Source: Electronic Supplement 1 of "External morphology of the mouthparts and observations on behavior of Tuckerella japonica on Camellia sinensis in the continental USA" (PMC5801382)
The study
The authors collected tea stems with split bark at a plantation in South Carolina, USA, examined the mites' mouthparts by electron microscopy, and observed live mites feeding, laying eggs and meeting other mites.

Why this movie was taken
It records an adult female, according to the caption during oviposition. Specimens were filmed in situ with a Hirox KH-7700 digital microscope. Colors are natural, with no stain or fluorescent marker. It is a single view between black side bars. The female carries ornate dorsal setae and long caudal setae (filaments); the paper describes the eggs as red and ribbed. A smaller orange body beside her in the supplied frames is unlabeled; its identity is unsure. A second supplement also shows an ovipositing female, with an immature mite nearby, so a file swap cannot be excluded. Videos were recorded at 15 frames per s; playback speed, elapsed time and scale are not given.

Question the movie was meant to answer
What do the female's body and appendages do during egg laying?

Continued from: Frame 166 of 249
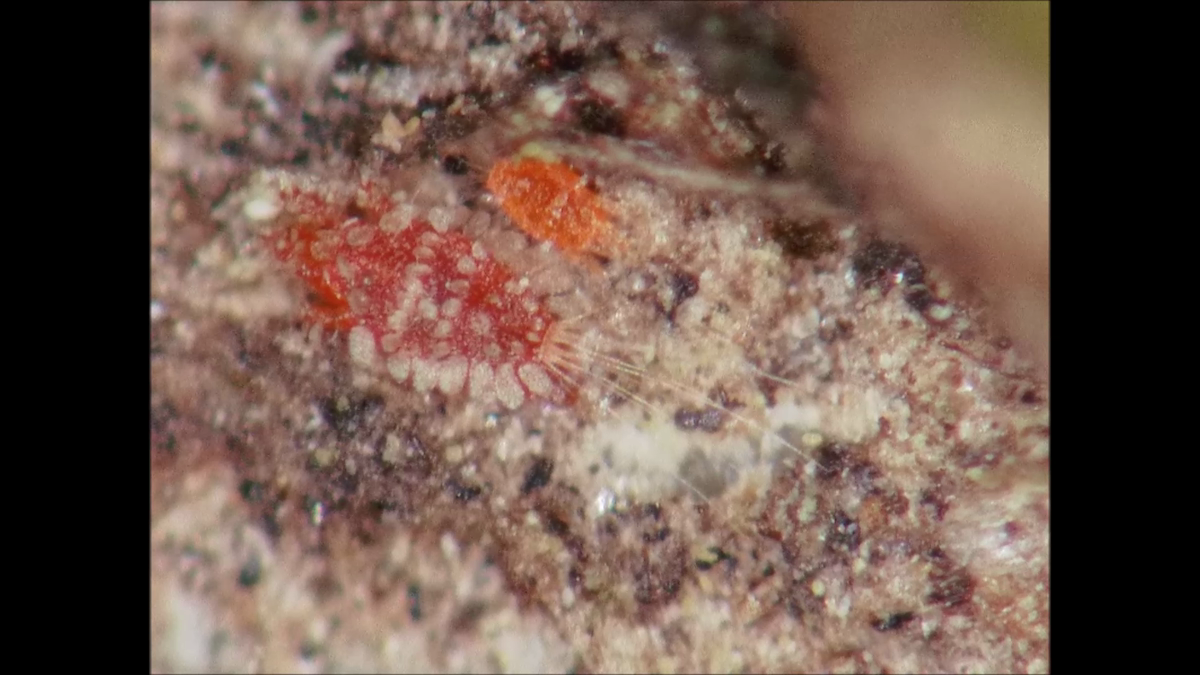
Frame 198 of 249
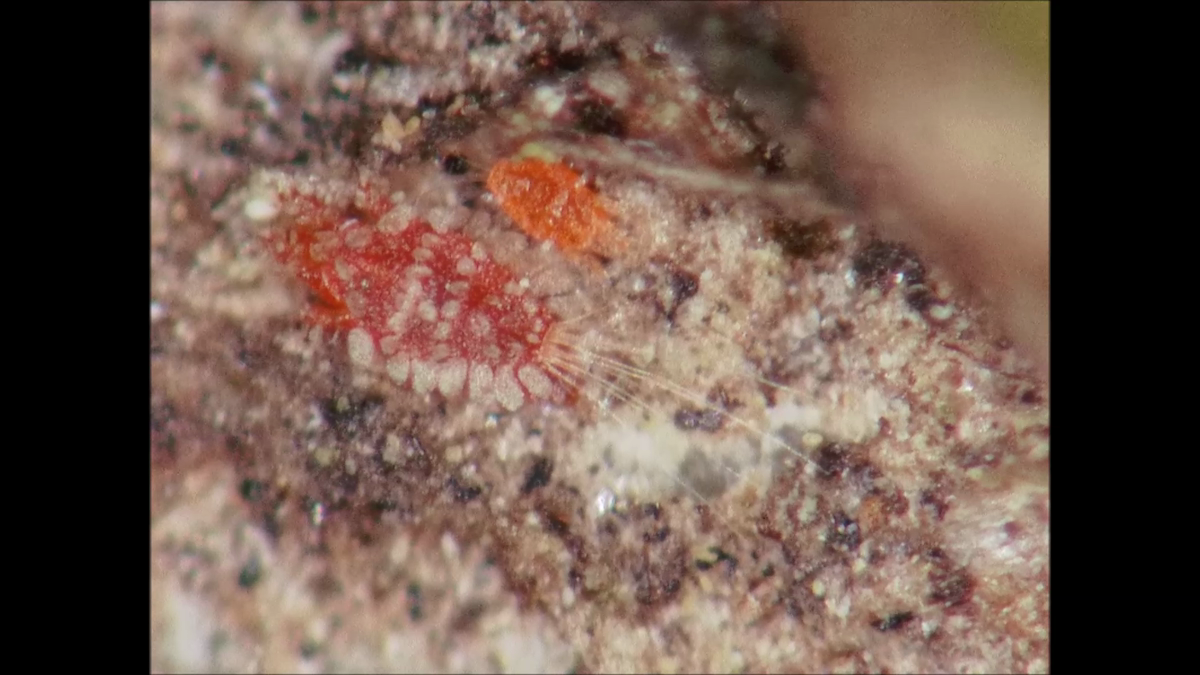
The female stays in her second pause, with her tail plate down for the whole interval and no beat in any exposure. This is much longer than the brief rest before frame 126, so the bout of beating has stopped, at least for now. She has not returned to her starting posture: her trunk keeps most of its lean toward the neighbour, easing back only slightly, and the fan is turned with it and opened a little wider than at the start. Muscle tone or fluid pressure in the legs and tail probably holds this pose, perhaps leaving the plate ready for another stroke.

The immature remains beside her flank with its filaments lowered behind it, so its nearness alone is not enough to sustain her beating. A touch, a movement or its own flicking was probably needed; an internal rhythm linked to laying is the alternative. The glossy bulge stays covered. The egg end still protrudes below her filaments and has not advanced, so this pause does not mark a visible delivery, and she stays over an egg that is probably only partly uncovered.

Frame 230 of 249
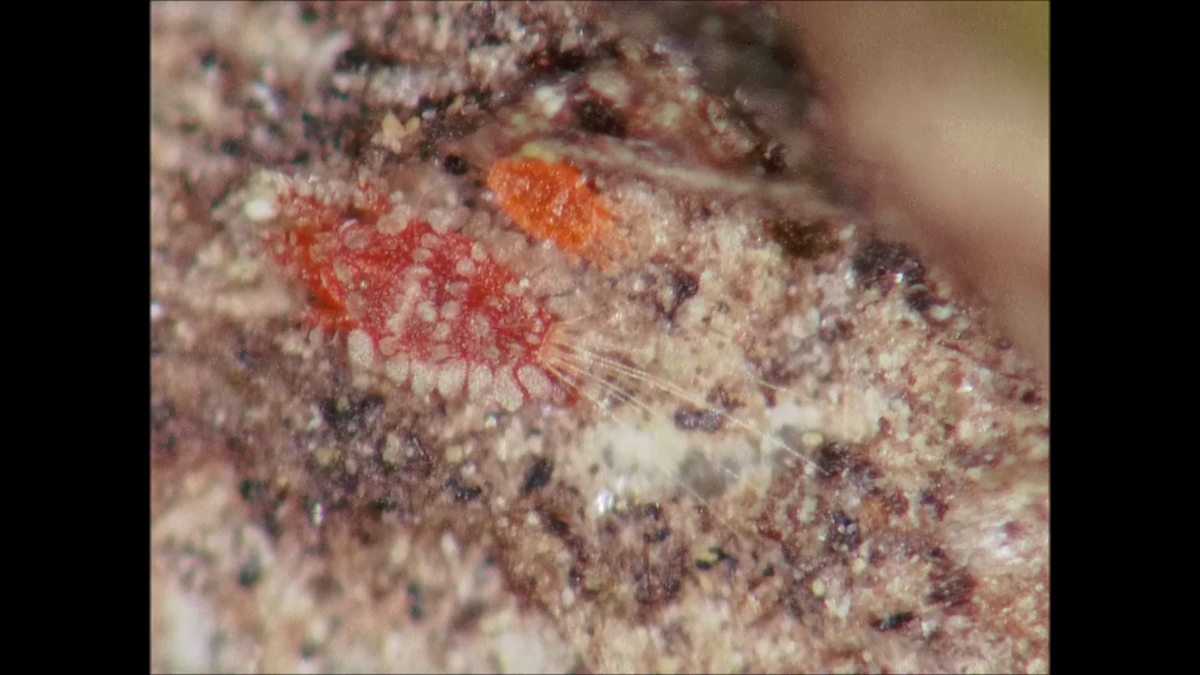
The female keeps her tail plate lowered, extending this pause to about 70 frames, near 2.3 s at the recording rate, with no beat. Her trunk settles back only a few thousandths of her body length from its lean, far more slowly than it leaned. The fan shows no clear narrowing. Sustained muscle tone or fluid pressure probably holds the posture, or she has settled into a stable position that needs little effort, with her legs still gripping the bark.

The immature also keeps its position beside her, with only slight changes around the legs at its leading end, perhaps small adjustments of grip or probing of the bark. These do not restart her beating, so minor movement nearby is not enough to provoke her in this state. The glossy rear remains covered. The ribbed egg end with its red tip still protrudes beneath her lowest filaments, exactly where it was during the beating. She is thus probably guarding or resting over a part-laid or freshly laid egg rather than pushing it out at a visible rate.

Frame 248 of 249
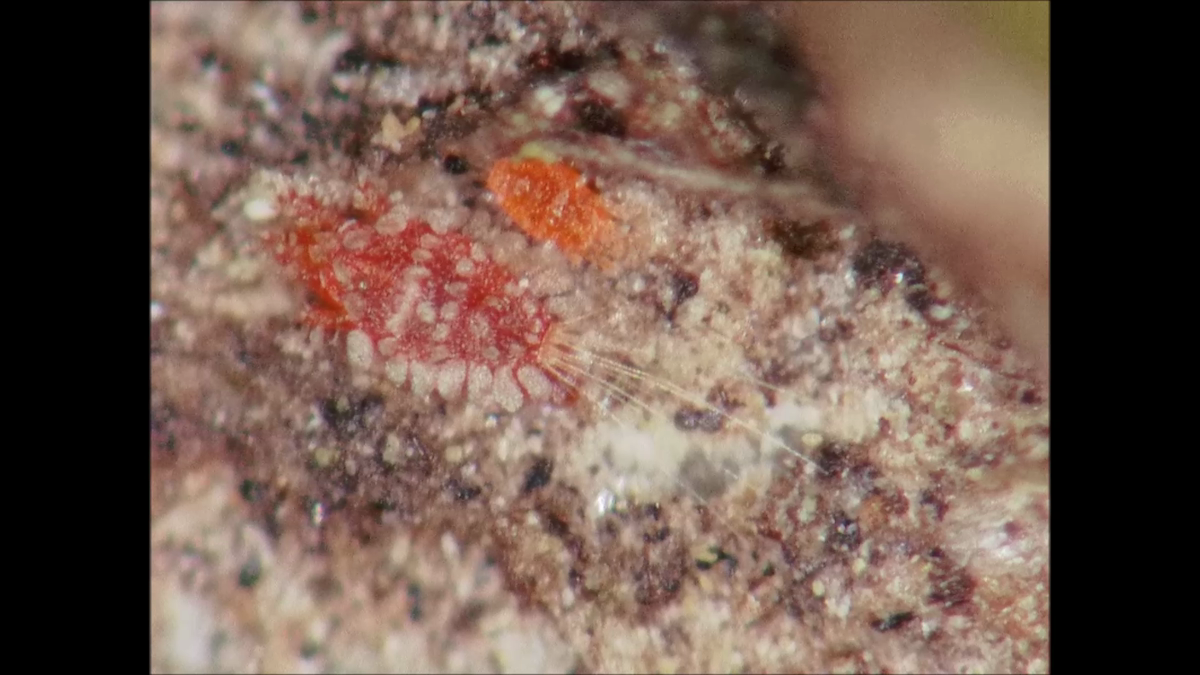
The female ends the movie still in her second pause, with the tail plate lowered and no beat since about frame 160. That is nearly 90 frames, but most pictures are stored twice, so it is about 3 s if each distinct exposure is one fifteenth of a second. Her trunk has recovered only about a quarter of its lean. Her legs probably keep their grip while the plate stays under steady muscle tone or rests in a stable position. The immature makes no clear step either, and the two remain side by side.

What the movie shows, then, is a near-simultaneous start to tail flicking, begun by the immature one exposure earlier, a bout of strokes by both animals with the female leaning toward the neighbour, and a long rest. The end of a ribbed egg probably lies beneath her filaments throughout and does not advance, so the bout interrupts or accompanies laying without visibly driving it. Defence against an approaching immature is the better explanation of the beating; a laying role for the raised tail is not excluded.

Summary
An ovipositing female *Tuckerella japonica* and a small mite, almost certainly an immature of her species, exchange flicks of their caudal filaments while the end of her egg probably already protrudes beneath her tail. Most pictures are stored twice, so times count distinct exposures at 15 per s, giving a movie of about 9 s. In frames 1-91 (about 3 s) she rests while the immature walks and turns along her flank. Its filaments flick at frame 92 and hers at 94. Until about frame 158 (some 2 s) she raises and lowers the tail plate that carries her filaments, with a short pause at 120-126; the muscles are inferred. Each full raise bares a glossy red rear. The immature's filaments also vanish and return, around 94-97, 118, 122-124 and 130-144, and at 136 one lies over its own back. Her trunk meanwhile leans toward it by about 6% of her body length, peaking near 144. From about 160 to the end (about 3 s) she rests with the plate down, and the lean only partly recovers. Neither mite retreats.

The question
The movie answers it partly. Her visible body lies still, flicks the caudal filaments forward and leans when an immature comes close, then settles again over the egg (compare frames 68, 116, 144 and 248). A pale ribbed band with a red tip under her lowest filaments has the same place on the bark, within about 1% of her body length, and the same look as the end of the egg that the study's other movie uncovers when a female walks off it. That egg is therefore probably the one here, and the other movie probably came later. The egg end does not advance between frames 94 and 248, so no expulsion is visible; the genital opening, legs and mouthparts stay hidden. The events fit the caption of the second supplement, a female flipping her setae forward while ovipositing as an immature approaches and flips too, so the two files are probably swapped. Defence is the better explanation of the beating; a laying role for the held raised tail (frames 102-118) is not excluded.

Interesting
1. The immature's filaments fade one exposure before the female's leave their fan (frames 92 and 94), whereas that caption describes the immature as responding to her. Either it provoked her or both answered one touch. The order is clear here, but a single start cannot show cause. High-speed filming of many encounters would test who leads.

2. The egg end stays fixed while her trunk shifts over it (frames 94-248), suggesting that the egg is stuck to the bark before she leaves it. My confidence is moderate, because most of the egg is hidden. Side-view filming through release would show when it adheres and whether she pushes or simply walks off it.

3. The glossy red bulge returns whenever the plate lifts fully (frames 102-156). It is smooth where the uncovered egg in the other movie is ribbed, so it is probably her own soft rear tissue, with moderate confidence; a wet egg surface remains possible. Filming non-laying females as they flick would separate these.

